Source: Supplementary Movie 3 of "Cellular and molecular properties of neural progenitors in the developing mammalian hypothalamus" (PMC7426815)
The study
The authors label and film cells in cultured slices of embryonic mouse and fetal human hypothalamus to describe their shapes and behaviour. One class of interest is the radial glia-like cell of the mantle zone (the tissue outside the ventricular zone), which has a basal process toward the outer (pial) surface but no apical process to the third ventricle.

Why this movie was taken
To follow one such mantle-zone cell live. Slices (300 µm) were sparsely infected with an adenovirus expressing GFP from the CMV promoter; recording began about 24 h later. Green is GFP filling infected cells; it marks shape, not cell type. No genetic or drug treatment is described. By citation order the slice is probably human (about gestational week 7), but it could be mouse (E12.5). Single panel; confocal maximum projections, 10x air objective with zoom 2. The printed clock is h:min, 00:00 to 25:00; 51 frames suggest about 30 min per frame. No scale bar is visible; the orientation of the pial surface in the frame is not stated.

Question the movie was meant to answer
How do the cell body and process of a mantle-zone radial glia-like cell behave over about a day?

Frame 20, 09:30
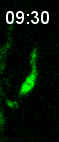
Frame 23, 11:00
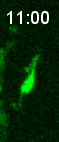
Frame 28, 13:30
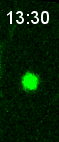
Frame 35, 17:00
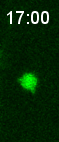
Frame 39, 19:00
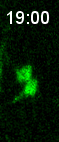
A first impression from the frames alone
The daughters seem to take one maternal pole each, after a period with no visible process. Seen: the mother has a front fibre and a trailing process until about 12:30, then no visible process from 13:30 to 17:30 apart from short points. From 19:00 one daughter's thick process points toward where the mother's trailing ending lay at 09:30, although its angle is more lateral than the mother's strand was. The other daughter's very faint fibre (about 20:30 to 22:30) follows the old front fibre. Inference: two hidden remnants may persist and refill, one per daughter, or both daughters may grow along prepared tracks. Known: in neocortex, thin basal fibres can persist through mitosis and be inherited. Splitting both poles of a bipolar mantle progenitor would be a distinct pattern.

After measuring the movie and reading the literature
Daughters regrow processes toward opposite ends after rounding
In one filmed human hypothalamic progenitor, a process at each end disappears from view for about five hours while the cell rounds up, and after division the two daughters carry new processes in roughly opposite directions that only loosely match the mother's old ones.

What cannot be tested comes first. Whether the two daughters inherit the mother's poles needs membrane labelling, 3D imaging every few minutes and several bipolar cells. This is one cell and one division, in a 10x projection at 30-minute intervals.

The movie follows a mantle-zone progenitor in a human hypothalamic slice (Fig. 2d). It has a front process and a thin trailing strand, rounds up, and divides. The first reader proposed that each daughter takes one maternal pole.

The sequence is real. The front process is measurable until 12:30 and the trailing strand until 13:00. From 13:30 to 17:30, nine averaged frames show no signal above shifted blank paths on any old or future route, and 18:00-18:30 is blank too. By 19:00 the lower daughter has a bright process. At 20:30-22:30 a faint fibre runs upward above the other.

Continuity with the mother's poles is weaker, and the measurements point both ways. Against it, the lower process differs by about 40 degrees from the strand as last seen, the upper fibre is a few pixels off the last front process, and a third thin line, perhaps a neighbour's, follows no old route. For it, the trailing ending's 10:00 position is re-occupied, the old front and strand paths are weakly re-occupied, and the faint fibre's path had carried maternal signal before. Left-edge labelled cells and probable registration make small overlaps unreliable. Two sisters stacked along the radial axis would be expected to grow outward in opposite directions without inheritance (inference).

Of five other movies opened, none shows a bipolar mantle cell dividing clearly, so repetition is 0 of 5 and untested. Each alternative appears once: in Movie 4 a thinned fibre stays detectable and refills; in Movie 2 a fibre is lost from view for one dark frame and then advances again.

The paper uses this cell to show movement of the cell body before mitosis. Its figure shows the processless round cell and the new lower process, but the passages read do not discuss them. The nearest known result is human neuroepithelium, where 40 of 40 cells retract and both daughters regrow (PMC5290330). Bipolar basal progenitors are known in cortex. What is left as new is one hypothalamic mantle cell with two poles lost and opposite outgrowth.

Withdrawal and new outgrowth is the most likely reading (65%), inferred rather than seen. One hidden pole per daughter is possible (8%). The long rounded stage may also reflect culture stress, which is untested. Interest is low.

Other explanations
A. Two hidden remnants refill, one per daughter (about 8%). For: Movie 4's fibre falls from 11.5 (03:15) to 5.1 (04:00, z 8.6) and refills to 46.1 (04:15) on its route; partial re-occupation of old paths here. Against: Movie 4's thinned fibre is still detected in single frames, whereas nine averaged frames here show nothing; angles and offsets do not match closely. Not excluded: a submicron tether at 10x.
B. One remnant (basal fibre) inherited, the other process new (about 14%). For: known for radial glia (PMC5290330); the upper fibre appears long and thin; the daughter-fibre path held maternal signal, 9.5 (3.5), at 09:30-11:00. Against: offset from the last front ridge and wisp; clear only from 20:30.
C. Neighbour overlap as the main cause (about 13%). For: the upper-left line and far lower process reach left-edge GFP; the upper fibre's owner is unproven. Against for the lower process: at 19:00 it is brightest at the daughter and fades outward.
D. Drift or scaling: background varies between frames. It weakens path matching; it does not readily explain eleven blank frames, since the soma stays bright.
E. Culture stress: a visible rounded stage of over 4 h is long beside the 34 min mitosis the paper gives for mouse ventricular cells. Not tested.

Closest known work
Nearest: PMC5290330 (opened). Human neuroepithelial cells, CMV-GFP adenovirus in slices: 40 of 40 retract the basal process in mitosis, both daughters regrow one, often at a new position; radial glia keep theirs. Same: loss, then processes in both daughters. Left as new here: a hypothalamic mantle cell, two poles rather than one, outgrowth in opposite directions, n = 1.
PMC11098750 (opened): human cortical basal radial glia, some bipolar in mitosis; the passages read do not describe one pole per daughter.
PMC7619237 (opened): isomorphic division of elongated cells that avoid full rounding; our cell rounds.
PMC6710321 (review, opened): bRG with basal, apical or both processes; daughters lacking the basal process can regrow one. Betizeau 2013, cited there, was not opened.

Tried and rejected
Hidden remnants: nine rounded frames averaged along six paths, nothing above the null. A similar line measurement (null from laterally offset paths) detects Movie 4's thinned fibre and finds none in Movie 2 at 05:00. Ridge overlap of maternal and daughter paths: rough only. Movie 8: crowded column, not decidable. Movie 5: daughters stay round. Movie 1: ventricular cell, other labelled fibres overlap. Nine literature searches (eight returned for these topics, none on pole partition); reading was by passage, not whole papers.

